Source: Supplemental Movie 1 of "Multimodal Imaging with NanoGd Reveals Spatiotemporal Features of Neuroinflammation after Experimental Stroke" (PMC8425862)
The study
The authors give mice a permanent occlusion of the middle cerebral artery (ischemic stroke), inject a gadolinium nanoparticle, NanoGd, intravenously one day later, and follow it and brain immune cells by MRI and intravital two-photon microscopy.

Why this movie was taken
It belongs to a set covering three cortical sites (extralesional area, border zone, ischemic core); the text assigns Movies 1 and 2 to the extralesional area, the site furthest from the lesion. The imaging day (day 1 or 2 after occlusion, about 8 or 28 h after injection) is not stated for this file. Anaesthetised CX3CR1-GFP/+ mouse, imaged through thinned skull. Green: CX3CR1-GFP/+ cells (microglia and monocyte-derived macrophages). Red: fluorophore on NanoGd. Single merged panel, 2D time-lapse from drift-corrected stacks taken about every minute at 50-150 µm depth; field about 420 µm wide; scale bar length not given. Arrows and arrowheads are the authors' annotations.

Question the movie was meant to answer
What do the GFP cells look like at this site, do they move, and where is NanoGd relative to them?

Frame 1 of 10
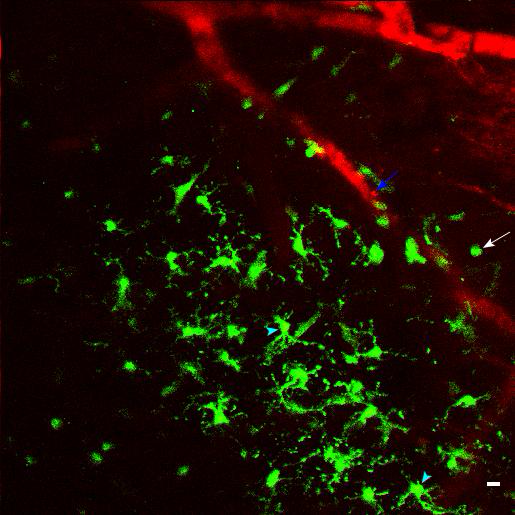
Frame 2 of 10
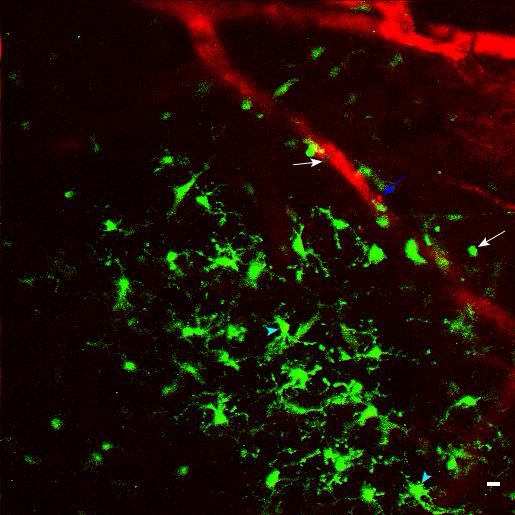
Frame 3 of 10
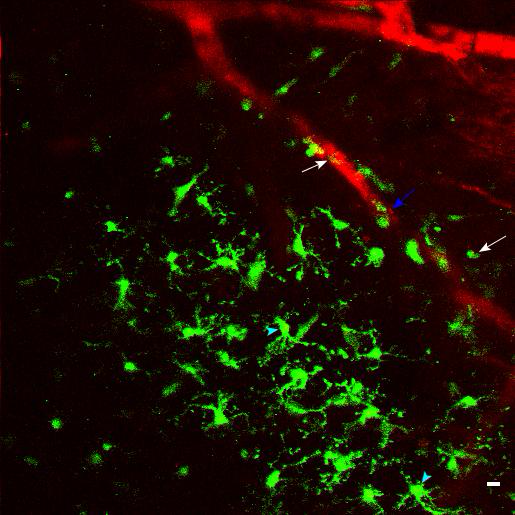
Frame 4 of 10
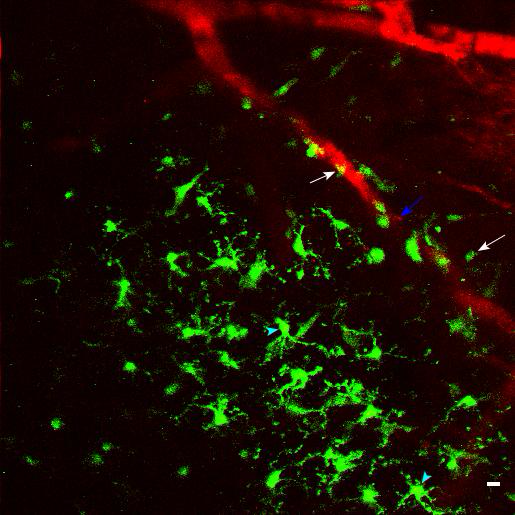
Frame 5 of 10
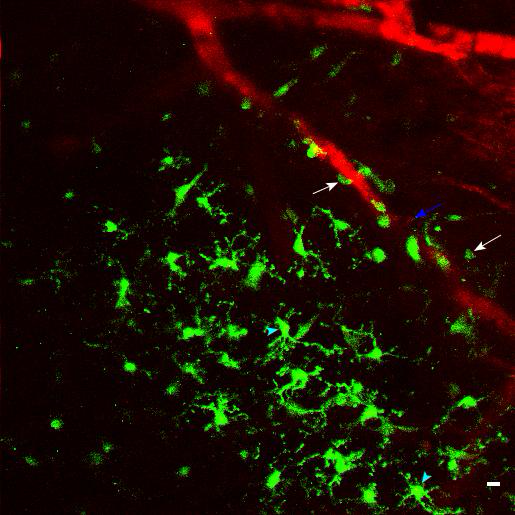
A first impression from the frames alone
Unannotated GFP-negative NanoGd spot moves stepwise between two microglia. Seen: a compact NanoGd spot starts against one branched GFP cell, moves about 8-10 µm per frame in a fairly consistent direction, and reaches the edge of the compact branched cell in frame 4. It is then no longer detected. It carries no clear GFP and the authors do not mark it. Known: free particles in flowing blood would move much faster, and neutrophils lack CX3CR1-GFP and can move at this pace. Inference: this could be a GFP-negative leukocyte carrying NanoGd in tissue or in an unfilled capillary. If in tissue, NanoGd would be entering cortex far from the lesion inside a cell and not by leakage. Separate noise spots or slow plasma pockets remain possible.

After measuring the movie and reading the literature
Faint red dot creeping between two microglia
In one movie, a small nanoparticle-bright dot without the green microglia label seems to creep about 8-10 micrometres per minute between two microglia, but only two of its four positions are clean, and the file cannot show whether it is a cell or whether it is in tissue.

What is missing comes first. Calling this spot a leukocyte in tissue needs a leukocyte label, an endothelial label and unflattened stacks; none exists in these files. Identity, uptake into a cell and location are therefore untested.

The reader described a small red (NanoGd) spot without GFP stepping between two microglia in frames 1-4. It is one spot, in one of two extralesional movies, and two of its four positions are clean. In frames 2 and 3 there is a compact red blob (amplitude 80-88 grey levels, FWHM 4-5.5 px) where GFP stays low throughout. Frame 1 touches a GFP process. Frame 4 lies where a GFP cell edge stood two frames before. Joined up, the steps are 10.0, 8.2 and 8.2 µm per roughly one-minute frame, on a path bending by about 85°; drift is below one pixel. Strict four-frame linking does not recover it, and nothing comparable continues.

Under a novelty filter it is the only three-frame moving track (shuffled mean 0.03, p = 0.03 at thresholds 25-35; p = 0.08 at 15; post hoc). Background red maxima are sparse, but isolated spots of similar strength occur. The same detector gives 7 tracks against 1.39 in core Movie 3, where the authors mark such cells, and none in the other extralesional movie or in core Movie 4.

One trap was checked. In Movie 2 a red patch follows a moving GFP cell, lying where that cell was one frame earlier (residual +20.4 at lag one, near zero otherwise). It could be misread as a GFP-negative NanoGd cell; its cause is unknown. The main movie shows no such lag-one excess, and the frame 2 and 3 sites never held a GFP cell. The frame 4 end point is suspect, and with it the claim that the spot reaches the compact cell.

A NanoGd-bearing GFP-negative leukocyte, in an undyed capillary or in tissue, is the leading reading at about 45%. Chance linking is about 35% and cargo beside a microglial process about 13%. Its small size, 3-5 µm, counts against a whole neutrophil.

The paper anticipates the idea. Its text reports such cells in core and border zone, and its movie legend says dark blue arrows mark GFP-negative cells that could be neutrophils. One arrow follows a spot about 29 µm away in this very movie. Motile neutrophils meeting microglia after stroke are established with genetic labels (PMC5854356). What remains is one short, unmarked, possible example. Cell-borne NanoGd entry into non-lesional cortex would be new, but is untested here (about 10%).

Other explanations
1) Unrelated one-frame red spots (plasma pockets, noise, compression colour errors beside GFP edges) linked by eye: ~35%. For: similar unlinked spots, block artefacts around GFP, f1 and f4 abut GFP, post hoc test. Against: low spot density, shuffled mean 0.03, smooth profile in f3.
2) NanoGd-containing debris or vesicle at a microglial process: ~13%. For: the path runs beside the GFP process between the two cells. Against: green ~5 at f3.
3) Red 'echo' of a GFP cell displaced in time: ~5% for the track, higher for f4 alone. Such a pattern exists in Movie 2: in 5 of 5 frames measured (f3-f7) a red patch behind the white-arrow cell lies where that GFP cell was one frame earlier (green 228-252; residual +20.4 at lag 1, about 0-1 at other lags). One cell in one movie; cause untested (export or averaging echo, or signal really left behind). In the main movie there is no lag-1 excess (-0.6 over 7 patches; the first version gave +4.1 on only 4 pixels), and f2 and f3 sites never held GFP above 32.
4) Free particle in flowing blood: unlikely at this speed if the points are one object (established knowledge).

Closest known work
PMC8425862 (source, opened): moving GFP-negative NanoGd spots suggested to be neutrophils in core, border zone and, by arrows, this movie; differs in that this spot is unmarked and lies off the visible vessel among microglia.
PMC5854356 (nearest outside paper, opened): two-photon after photothrombosis with tdTomato neutrophils and GFP microglia; motile parenchymal neutrophils, others in capillaries, nearly immotile on microglial contact and sometimes engulfed. Differs: genetic identity, inside the infarct, no nanoparticle. Left as new: at most nanoparticle carriage by such a cell in non-lesional cortex, which is untested here.
PMC7753044 (passages opened): neutrophil migration, microglial contact and return to blood after LPS, not stroke.
PMC10323616, PMC11077645, PMC13462415, PMC10674452 (openings only): neutrophil-carried or neutrophil-assisted nanoparticle delivery to ischemic brain or tumour.
PMC10495839 (opening only): capillary stalling, relevant to the capillary rival.
One search for neutrophils in cortex remote from the infarct returned nothing matching; not proof of absence.

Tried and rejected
Strict four-frame linking: no track at this site. Vessel search along the path: none seen, not decisive. Drift: too small. GFP-echo test: positive in Movie 2, negative for f2 and f3 here, ambiguous for f4. Apparent mover in Movie 2 ((272,223) f4 to (271,240) f5) rejected as that echo. A whole-movie correlation of red with earlier or later green peaked at lag 0 in all 6 movies and did not help separate echo from no echo. Two scripts returned no output and are not used.

